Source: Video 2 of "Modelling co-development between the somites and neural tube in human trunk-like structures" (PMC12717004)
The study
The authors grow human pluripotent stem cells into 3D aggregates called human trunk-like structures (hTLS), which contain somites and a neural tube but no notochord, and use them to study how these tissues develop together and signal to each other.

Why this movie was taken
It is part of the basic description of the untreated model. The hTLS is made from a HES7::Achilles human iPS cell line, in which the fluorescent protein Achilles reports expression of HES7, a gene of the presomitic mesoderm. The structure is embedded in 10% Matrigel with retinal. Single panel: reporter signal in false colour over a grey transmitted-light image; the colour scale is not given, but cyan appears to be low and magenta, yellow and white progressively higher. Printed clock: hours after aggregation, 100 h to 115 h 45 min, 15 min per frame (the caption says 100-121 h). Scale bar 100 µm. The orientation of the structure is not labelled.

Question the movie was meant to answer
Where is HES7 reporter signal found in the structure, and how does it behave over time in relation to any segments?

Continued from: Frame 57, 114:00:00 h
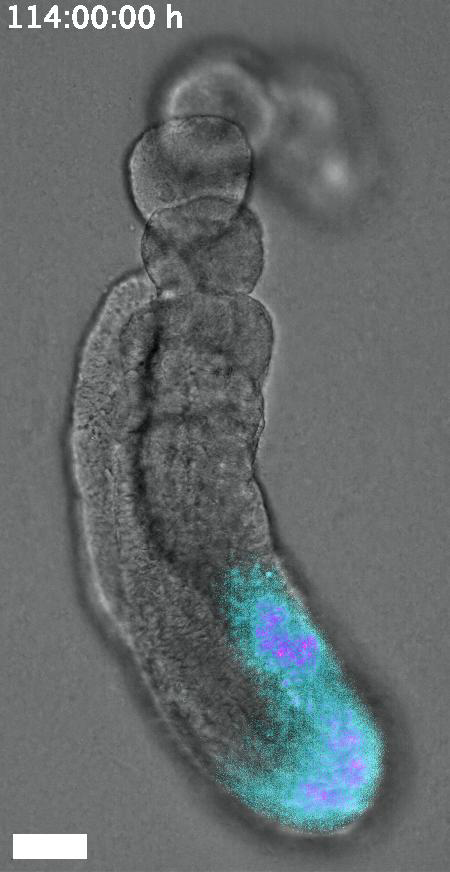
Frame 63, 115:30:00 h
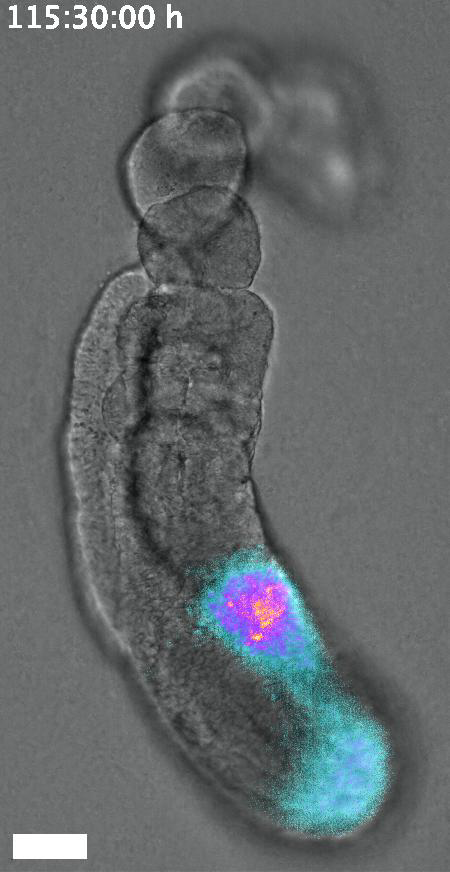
PSM cells in the anterior band complete their third recorded HES7 rise and peak at about 115:00, five hours after the 110:00 peak. The tip plateaus from 114:15 to about 114:45 and then declines, so it still leads. The band's peak is lower than those at 105:00 and 110:00; a waning clock, bleaching or increasing tissue depth could each explain this.

Within the band, the posterior half is brightest at first, the anterior half overtakes it by about 114:45, and from 115:15 posterior cells dim while the anterior core stays high. The centre of the signal shifts nearly 50 µm anteriorly, repeating and exceeding the forward shift of 110:30. Since the anterior focus itself stays put, graded delays between local clocks probably produce this wave. Linking tissue thins, and the reporter's anterior limit stays about 100 µm or more behind the second notch, some 80 µm posterior to its place at the 110:00 peak.

In HES7-off tissue, fine slits inside the two most recent segments, faint around 114:00, become clearer. Their cells may be polarising around a central cavity, as in epithelial somites, but a focus change could also reveal these. The transverse boundary stays strong between them.

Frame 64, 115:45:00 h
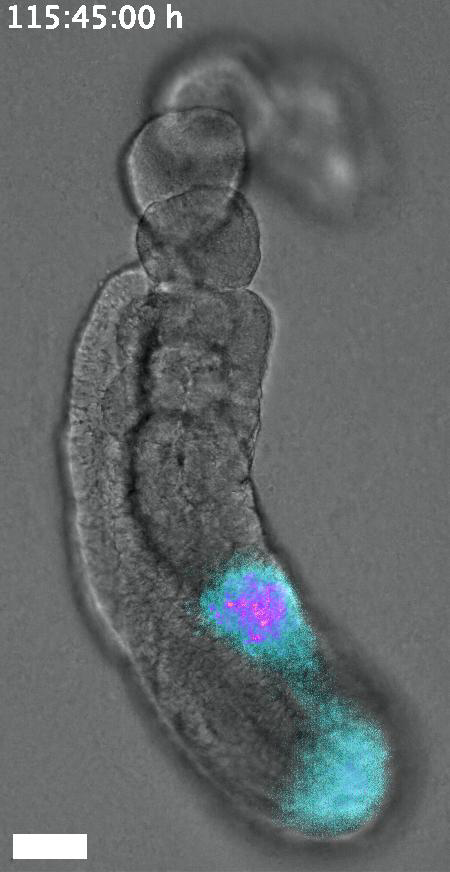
PSM cells in the anterior band begin their fourth recorded HES7 shutdown, about five hours after the fall that followed the 110:00 peak. In 15 minutes the band drops from high to intermediate and shrinks from its margins in place, leaving its brightest clusters near the centre. The tip, already declining, slips only slightly, and linking tissue thins further. Delayed self-repression and rapid reporter loss probably drive this fall as before; as in earlier cycles, direction shows in the rise and not in this loss.

HES7-off tissue shows no new boundary, and small contrast changes around the slits look like focus, so cavity formation remains unproven.

Across the recording, HES7 stays in the PSM, cycling about every five hours with the tip leading and each peak weaker than the last, and never returns in formed segments. Boundaries become visible well anterior to the oscillating zone, whose limit steps back roughly 80-115 µm per cycle, close to a segment length. So these cells keep a segmentation clock without a notochord, although the movie does not show that each cycle makes one segment.

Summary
PSM cells run a segmentation clock: delayed HES7 self-repression probably makes reporter rise and fall, while more anterior cells leave the oscillatory state and segment. At 100 h reporter fills the posterior half, and it is nearly lost from the anterior band by 102:00. The tip restarts at about 102:15, 107:15 and 112:15-112:30. The anterior band peaks near 105:00, 110:00 and 115:00, typically 30-45 minutes after the tip, so the period is about five hours. In each cycle the rise passes from the tip to the anterior limit in about an hour, roughly a fifth of a cycle, whereas the fall is more nearly simultaneous. Peaks and troughs weaken each cycle.

HES7-off tissue meanwhile segments. A third rounded block becomes bounded between about 101 and 105 h. A flank indentation at 106:30 is followed by a transverse line from 108:30 and an oblique line by 110:30, which may be two boundaries or one cleft at two depths. A second notch appears by 113:15. Fine slits inside the newest segments at 115:45 may be cavities, but this is unproven. The axis also lengthens.

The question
Clearly for location and rhythm, partly for segments. HES7 reporter occupies the unsegmented posterior tissue and is essentially absent from formed segments (100:00, 115:45). It oscillates about every five hours: 101:30, 106:30 and 111:15 catch successive falls, 105:00, 110:00 and 115:00 the peaks, and 103:45, 108:30 and 113:30 the tip leading. The ordered rise is a shallow posterior-to-anterior phase wave; such waves arise from offset local clocks rather than a travelling signal (PMC8048467), and human somitoids also show them (PMC9050736).

New boundaries become visible in HES7-off tissue, the second notch about 100 µm or more anterior to the reporter. The reporter's limit at each peak steps back about 80-115 µm, close to a segment length. Three or four boundaries over three cycles could fit one segment per cycle, as reported in somitoids (PMC9050736), but they sharpen gradually and focus varies, so this is not proven. The footage ends at 115:45, before the captioned 121 h.

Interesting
At successive peaks the oscillating domain shortens from roughly 450 to 375 µm, and from about 500 µm at 100:00, while the axis lengthens. Segmentation may be outpacing the supply of posterior PSM cells. I am fairly confident of the shortening; the cause is a guess. Cell tracking, EdU labelling and FGF/WNT readouts at matched phases would test it.

The oscillation dims each cycle, in both tip and band, at peak and trough. The clock may be waning as PSM runs down, but bleaching or thicker, less focused tissue would look similar. A constitutive reference fluorophore would separate these.

Reporter on the flank beside the presumed neural strip, present at 100:00, is nearly gone by 115:45. Neural tissue may be extending there, perhaps from progenitors that stop making mesoderm, or tissue may have rotated. Confidence is moderate for the loss, low for the cause. Lineage tracing and 3D imaging with SOX2, TBXT and TBX6 would separate these.

Tip and band often form two strong domains joined by weak tissue. Middle cells rise in order between them but with low amplitude; they may oscillate weakly, be out of synchrony, or lie out of focus. Single-cell volumetric tracking would distinguish these options, and cutting the link would show whether the band needs the tip.

